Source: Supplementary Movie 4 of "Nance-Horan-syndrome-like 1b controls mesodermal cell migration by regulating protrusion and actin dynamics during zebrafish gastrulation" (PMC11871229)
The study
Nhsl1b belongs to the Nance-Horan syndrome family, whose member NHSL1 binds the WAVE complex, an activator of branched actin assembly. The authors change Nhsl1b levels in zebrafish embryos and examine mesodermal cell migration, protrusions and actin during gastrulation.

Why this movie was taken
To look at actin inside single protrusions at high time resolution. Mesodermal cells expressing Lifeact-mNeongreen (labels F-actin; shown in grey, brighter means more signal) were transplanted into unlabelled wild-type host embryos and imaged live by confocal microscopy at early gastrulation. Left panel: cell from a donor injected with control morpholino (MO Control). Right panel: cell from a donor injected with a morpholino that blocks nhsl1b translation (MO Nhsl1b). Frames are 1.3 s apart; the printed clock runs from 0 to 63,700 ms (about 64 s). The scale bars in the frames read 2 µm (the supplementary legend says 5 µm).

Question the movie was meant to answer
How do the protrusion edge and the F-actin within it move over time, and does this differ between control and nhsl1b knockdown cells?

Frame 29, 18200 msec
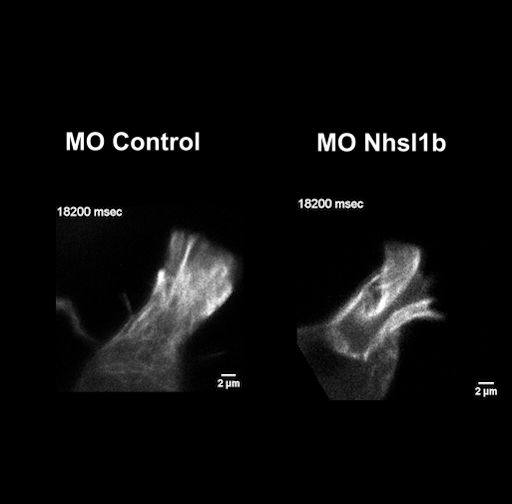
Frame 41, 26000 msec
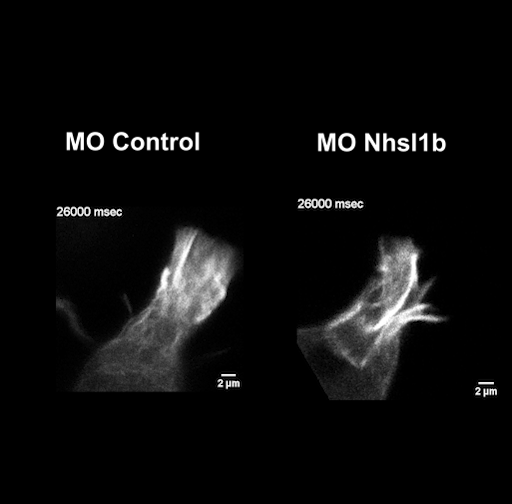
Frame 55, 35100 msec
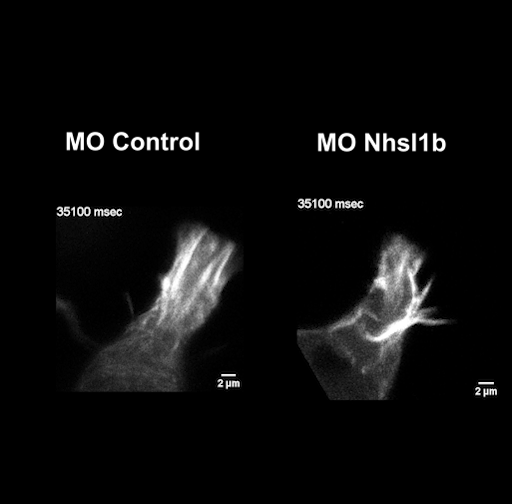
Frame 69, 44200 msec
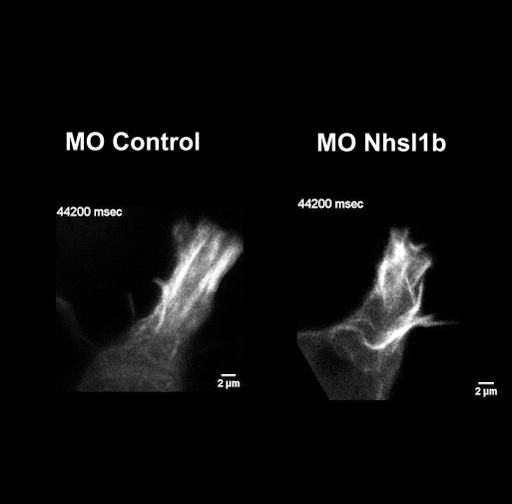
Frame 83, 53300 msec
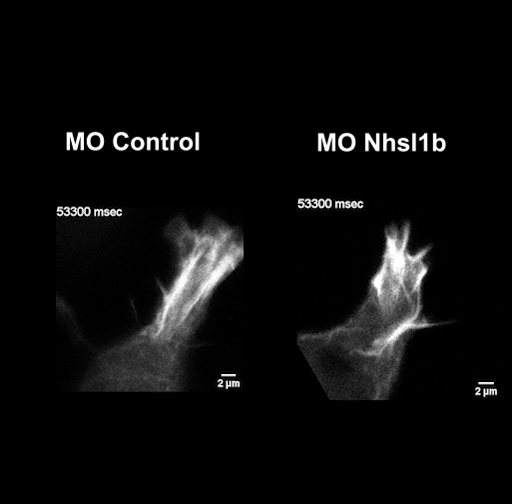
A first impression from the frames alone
Arc seems to slow as it joins the flank bundle, before flow through the front sheet slows. Seen: the rear turn of the arc moves back quickly until about 26 s, then appears by eye to slow as it fuses with the lower flank bundle, while the notes put front-sheet flow at about 12 µm/min until 35 s. The whole front sheet then slows to about 8 µm/min while the edge keeps advancing. Inference: docking of the arc on a laterally anchored bundle may act as a late-engaging brake, so network ahead compresses and flow then falls. Continued edge advance with slower flow implies that net assembly (advance plus flow) falls at the same time, so reduced assembly is a real alternative to a stronger clutch. The knockdown flow phenotype may be a switchable state rather than a constant.

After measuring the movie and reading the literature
Actin arc slows first, front sheet seconds later
In one zebrafish cell with Nhsl1b knocked down, a curved actin cable halved its backward speed just after meeting a side bundle, and the actin sheet ahead of it slowed by about 40% some six seconds later; whether the first caused the second cannot be told from this single event.

First, the limits. This is one event in one morphant cell. A second docking, a laser cut, and adhesion or myosin markers would be needed to test the proposed brake, and none is available: the one companion movie opened has no docking arc, nor does the control panel.

A protruding cell builds actin at its front while the network slides backward. The paper reports that this flow is faster, on average, when Nhsl1b is knocked down. The first reader noticed that in this cell an arc slows as it joins a side bundle and the sheet ahead slows later.

That order is real here. The arc moves at about 13 µm/min, kinks at 27-29 s, and continues at about 6 (5 of 5 columns; lowest point). It meets the bundle at about 25-27 s. The sheet keeps about 12 µm/min until about 34-35 s and then drops to 6-8. This holds in 4 of 5 analysis settings, with 37 s in the fifth, and at 12 of 14 grid points; 17 of 24 material tracks break at 33-37 s. Synthetic sheets show that the method does not create the delay. It is not a perfectly clean two-step: a strand between arc and sheet, the rearmost rows and one bright spot slow at intermediate times.

The cause is untested and the evidence is split. For a brake: arc and sheet converge before the sheet slows, and the intermediate times fit a spread from back to front. Against: the gap ahead of the arc dims and hardly refills, so no pile-up is evident. I had taken a later return of fast flow as strong evidence against a lasting brake, but with bright patches removed the return is small and then undersampled, so I no longer rely on it.

I slightly prefer that the arc finishes a pull, since the sheet first speeds up from about 10 to 13 µm/min, and that the front then changes by itself: the tip tapers just as the sheet slows, and advance plus flow falls from 15.1 to 9.9 µm/min. Yet the body of the sheet does not narrow at that moment, density rises, and output per unit width barely changes at first. Adhesion under the sheet, which slows flow within seconds in fibroblasts (PMC2535565), remains possible.

The paper gives kymograph speeds and, in what I read, no change over time. What is left as new is the timing in a single cell: here a flow speed would differ by about 1.5-2 fold depending on when it was read.

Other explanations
1. Docked arc as a late brake (about 25%). For: order and lag fit; arc (6.6 µm/min) and sheet (12) converge for about 6 s before the sheet slows; strand, rear rows and spot have intermediate times, as a back-to-front spread would give. Against: the gap ahead of the arc dims 151 to 82 from 26 to 34 s, then only creeps to 90-96 by 39-47 s, so no clear pile-up; most sheet points slow together. A later flow recovery with the arc still docked would count against it, but the recovery is small or undersampled in the filtered test.
2. New adhesion or clutch under the sheet (about 20%). For: known effect (PMC2535565); denser front; edge advance not falling. Against: no marker; advance plus flow falls.
3. Position in the cell rather than time (about 10%): likely contributes to the arc slowing. Against for the sheet: fixed positions slow too.
4. Ordinary fluctuation or movement out of the plane (about 5%): flow also changes at 24-28 s and no depth data exist.
5. Frame drift: unlikely but weakly tested; cell-body patches are poor in texture and one includes the fixed crop edge.

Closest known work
Nearest, opened (passages): PMC2535565. Within seconds of a new focal adhesion, lamellipodial flow drops abruptly behind it, with denser material accumulating. Same: fast-to-slow switch over seconds. Differs: marked adhesion as trigger, local slowing, cultured fibroblasts.
PMC4714978, opened (passages): arcs fuse during centripetal flow into contractile bundles whose tension halts polymerisation at focal adhesions. Same: arc fusion followed by less assembly. Differs: U2OS stress fibres; no delayed sheet slowing in passages read.
PMC8553091, opened (passages): model in which adhesion strength slows flow and arcs form at the lamellipodium base. Differs: simulation, no docking.
PMC3765355, not opened (search abstract): elastic coupling of apCAM adhesions to flowing actin.
Left as new: only the timing, arc first and sheet 5-8 s later, in one morphant mesodermal cell in an embryo.

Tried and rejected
My earlier claim that flow returns to about 10 µm/min while the arc stays docked is withdrawn as a firm test: it holds in unfiltered windows and in 2 of 3 late ridges, 9.0 and 12.1 µm/min, with the third at 7.7 over most of its track, but the filtered test shows only a 0.8-1.8 rise by 50-57 s and almost no data later. The worry that the speed-up at 24-28 s was just the arc crossing the boxes was tested by excluding bright patches; the speed-up stayed. Central-axis ridges failed for diffuse features, with one crash. Duplicate frames were removed. A method-made lag was rejected with synthetic sheets. Arc speed and edge advance after about 50 s are unreliable because columns disagree. The arc is partly saturated from about 26 s; the front strip sampled is not.

